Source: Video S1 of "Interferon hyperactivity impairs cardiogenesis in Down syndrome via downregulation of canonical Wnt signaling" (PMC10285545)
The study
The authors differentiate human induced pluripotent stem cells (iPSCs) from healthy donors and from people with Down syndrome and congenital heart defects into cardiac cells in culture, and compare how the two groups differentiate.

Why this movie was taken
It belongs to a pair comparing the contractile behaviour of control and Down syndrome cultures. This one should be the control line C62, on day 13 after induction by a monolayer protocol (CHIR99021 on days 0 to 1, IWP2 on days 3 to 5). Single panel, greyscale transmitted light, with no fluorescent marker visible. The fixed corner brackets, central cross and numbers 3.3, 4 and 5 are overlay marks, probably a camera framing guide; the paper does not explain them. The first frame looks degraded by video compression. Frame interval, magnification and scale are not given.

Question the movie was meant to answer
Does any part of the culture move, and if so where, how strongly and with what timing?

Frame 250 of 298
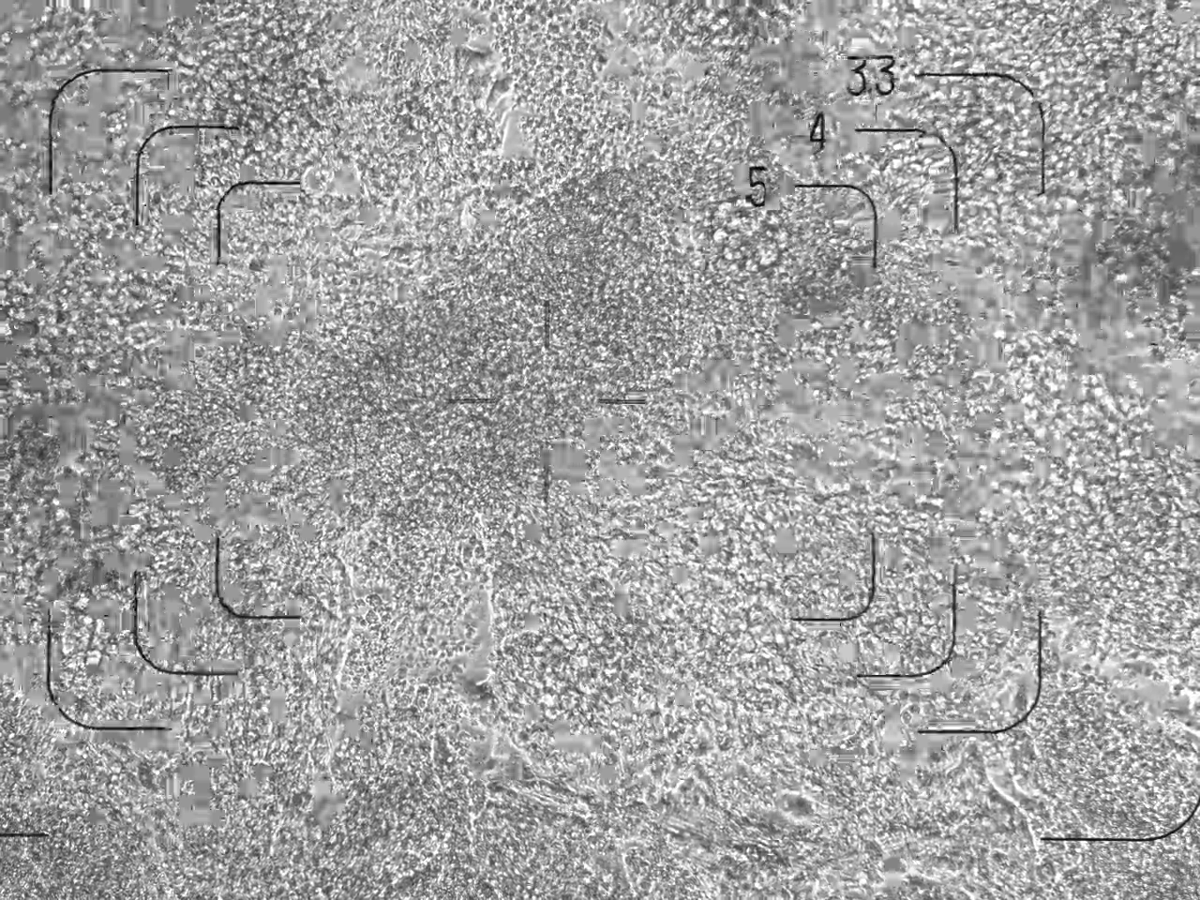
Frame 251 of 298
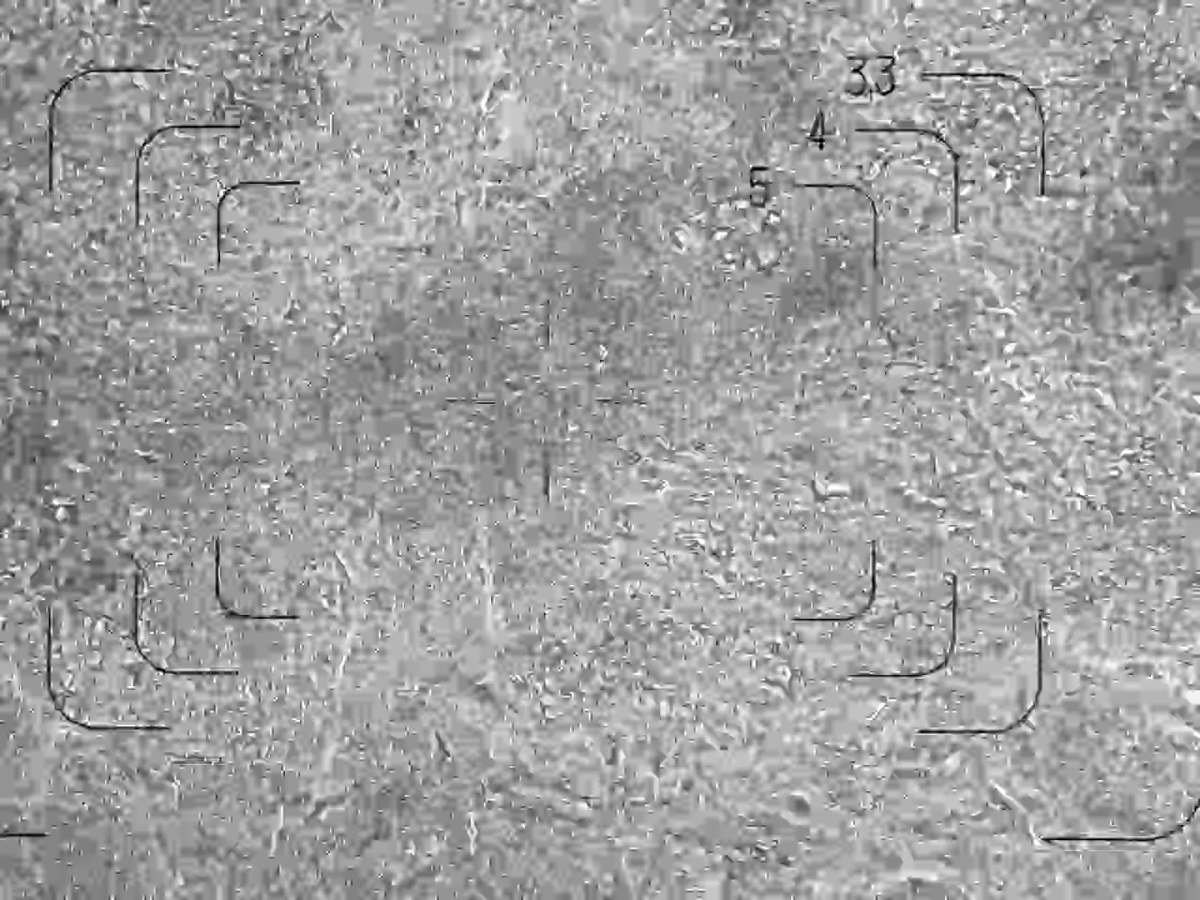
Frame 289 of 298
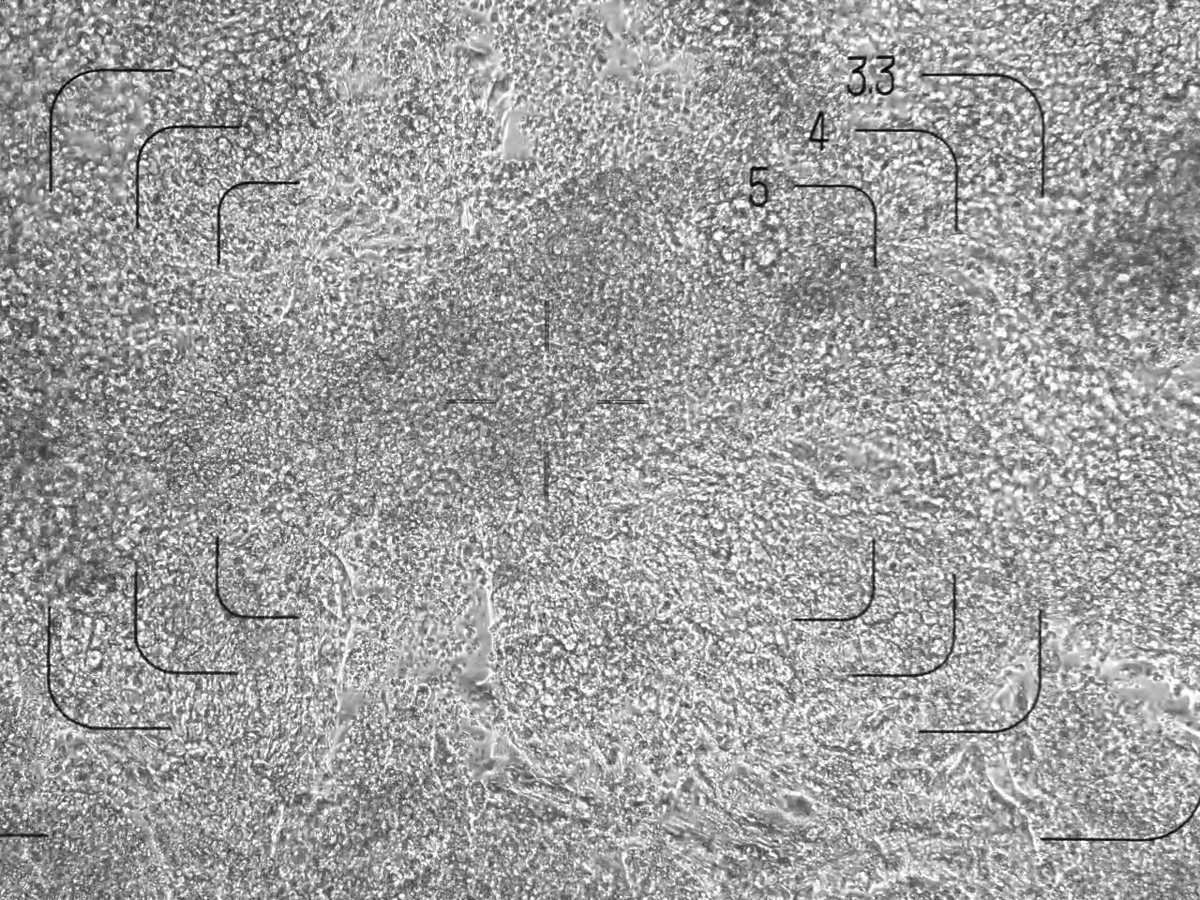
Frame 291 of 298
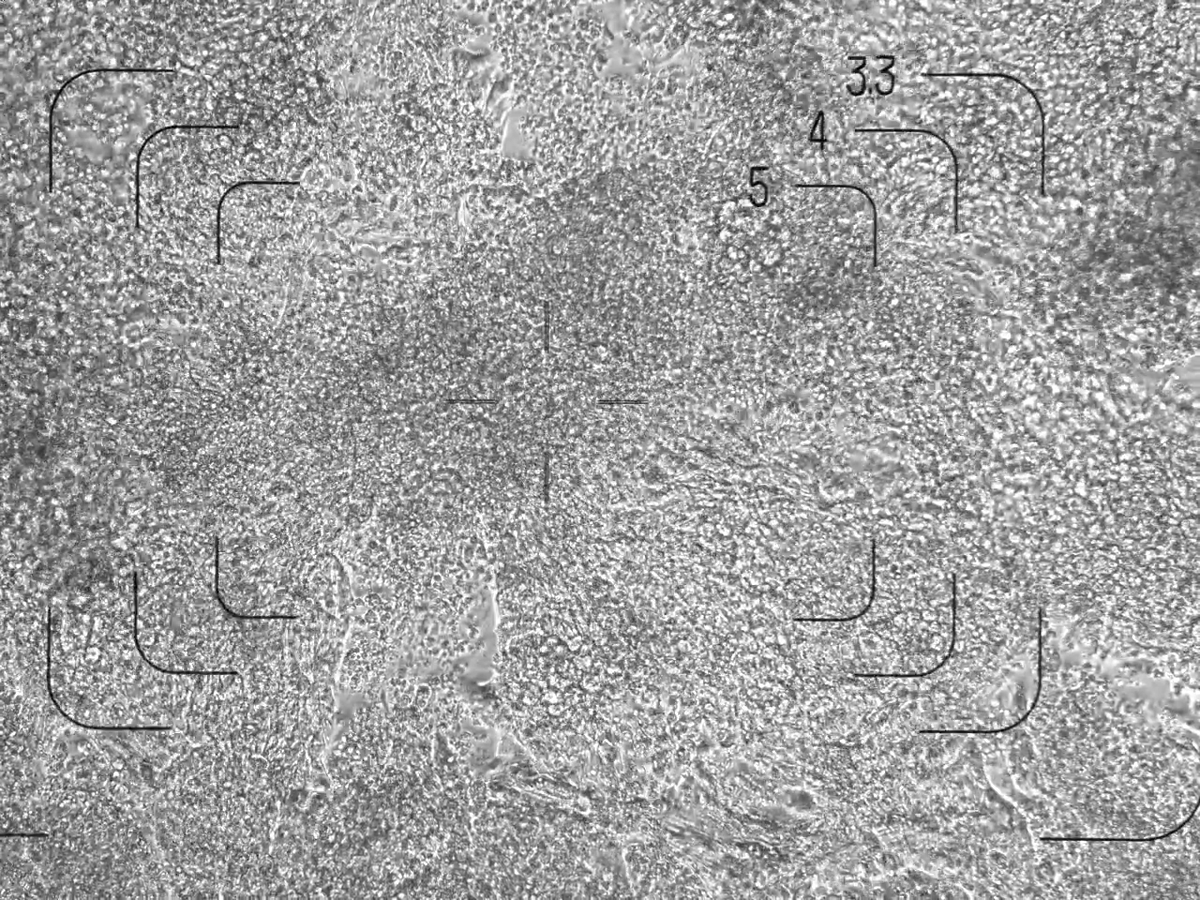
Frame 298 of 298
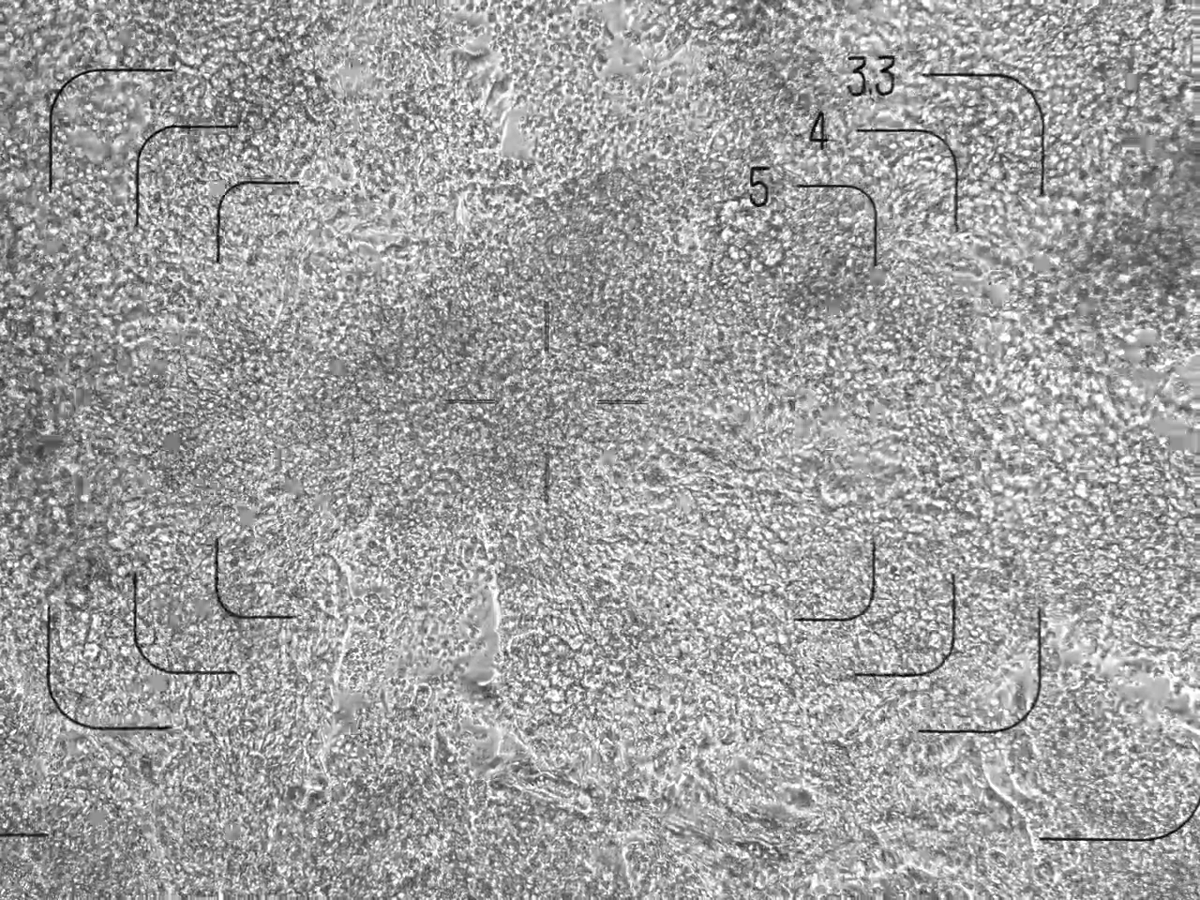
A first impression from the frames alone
The early fifth beat seems to enter the sheet from another side. Seen: the frame-by-frame notes place onsets near frames 26, 97, 163, 233 and 289, so the intervals are about 71, 66, 70 and 56 frames. In beats 1-4 both flanks begin, with the left slightly ahead. In beat 5 the right flank and granular tissue begin at 289 while the left is nearly still, and the left also lags when release starts at 297-298. The deformation pattern is otherwise unchanged. Established: coupled iPSC-cardiomyocyte sheets can contain several spontaneously active sites, and the earliest one drives each beat. Inference: a second site fired before the usual one was ready, so the focus shifted within one recording. A change of conduction path or entry from outside the field would look the same. Limits: there is only one such beat, the lag is about one frame and so close to rounding error, and dropped frames could shorten an interval, although they would not readily reverse the regional order.

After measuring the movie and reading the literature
One early beat starts from another side
In this sheet of human stem-cell-derived heart cells four beats move the tissue in almost the same regional order, but a fifth, early beat starts on the right and reaches the left side late by somewhat under one video frame, as if its trigger or its route had changed.

A sheet of heart cells beats as a unit because each beat spreads from whichever site fires first. If that site or the route changes, the order in which regions begin to move should change too. The first reader saw such a change in one of five beats of this control culture, and worried that a one-frame lag was rounding error. The test that would settle its cause, electrical mapping over many beats, cannot be run on this file.

The lag itself is real. I tracked tissue motion and timed each region between frames. Beats 2-4 are near copies: their delay maps correlate at 0.97-0.98, with 0.044 frame of scatter per tile. In beat 5 the left flank goes from 0.10-0.15 frame ahead of the field median to 0.42 behind, and the right leads by 0.28. A flow-free measure agrees: at frame 290 the left has completed 23% of its movement and the right 54%. Amplitude is unchanged. Beat 5 is also the early one, 55.7 frames against 66-71. Beat 1 is noisier, and late in its rise its right side is slightly ahead.

Compression does not explain it: normal beats re-encoded to fall 38 frames after a keyframe keep their order. Dropped frames cannot delay one side only, though they could have shortened the interval.

The meaning is less certain. A second site on or beyond the right is the simplest account, because it covers both earliness and order. But the right half keeps its internal order and shifts as a block; only the left is rearranged, later further left, with a step near a weakly moving band. One origin with a delayed route to the left would look similar. Motion is also an indirect guide to excitation. I put a real change of activation order at about 80%, a changed focus at about 50%.

Four of five other movies keep a fixed order in all beats (S2, S3, S4, S7). S6 has one odd beat of eight, but after a long pause, and the shortest intervals in S6 and S7 are followed by normal order. So 'early beat, right first' stands on a single event.

The paper reports frequency, amplitude and time to beating; I found nothing on origin or order. The phenomenon is known: the pacemaker region moved in 21 of 30 stem-cell-derived cultures on electrode arrays, and rat monolayers switch driving sites within 30 seconds. This is a well-measured new case of a known kind.

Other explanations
1. Same origin, route to the left slowed or blocked (about 30%). For: the right half keeps its order, only the left is rearranged, with a step near a weakly moving band at x about 360-540 px. Against: does not by itself explain why the beat was early; tissue had been at rest for tens of frames.
2. Changed mechanical coupling or contractility without electrical change (about 10%). For: motion and electrical order can differ in hiPSC sheets. Against: equal amplitude, parallel shift from 15 to 70% of rise, near-identical maps in beats 2-4.
3. Compression artefact (about 3%). For: a keyframe reset at frame 251, and both odd beats found (here and S6) come after it. Against: tested directly, re-encoded normal beats keep their order 38 frames after a keyframe; beat 1 follows the degraded opening and is not reversed at half-rise; last beats in S2, S4 and S7 are normal.
4. Dropped frames or a splice: cannot delay one side against the other (<3% for the order), but could have shortened the 55.7-frame interval; without timestamps this is not excluded. S3's intervals vary by only 1.0%, which does not prove the point for this file.
5. Rounding error: excluded by 0.044-frame noise.

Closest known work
Nearest: PMC8920264 (opened), stem-cell-derived cardiomyocyte cultures on multielectrode arrays; the pacemaker region moved at least twice in 21 of 30 recordings, sometimes through a one-beat transition. Same: origin changes between consecutive beats. Differs: electrical; the passages I read do not tie a move to a short interval. Left as new: one label-free example in an undisturbed differentiating control culture, coinciding with one early beat and with only the left half rearranged.
PMC9135279 (opened): software that detects such translocations.
PMC4452796 (opened): neonatal rat monolayers, 1.3 activation sites on glass and 2.8 on PDMS per 30 s, the driving site switching between beats; calcium mapping.
PMC7511828 (opened): hiPSC-CM sheets, motion vectors with field potentials; motion order follows the pacing site, but spontaneous contraction starts at several sites while excitation is unidirectional. Limits what motion can say about a focus.
PMC9541716 (found, not opened): beating variability in murine cultures.

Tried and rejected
- Rounding error, duplicated frames, keyframe or compression artefact, weaker left contraction: tested, do not explain the order.
- Mirror-image reversal of the whole field: rejected, the right half keeps its pattern.
- A first projection analysis of S3 suggested changing orders in many beats; the beats are so close that no rest frame exists, and flow against one fixed reference removed it.
- S6 as a replicate of 'early beat, other side': rejected, its odd beat is late and involves one corner.
- 'Early beats change order' as a general rule: not supported by the short intervals in S6 and S7.

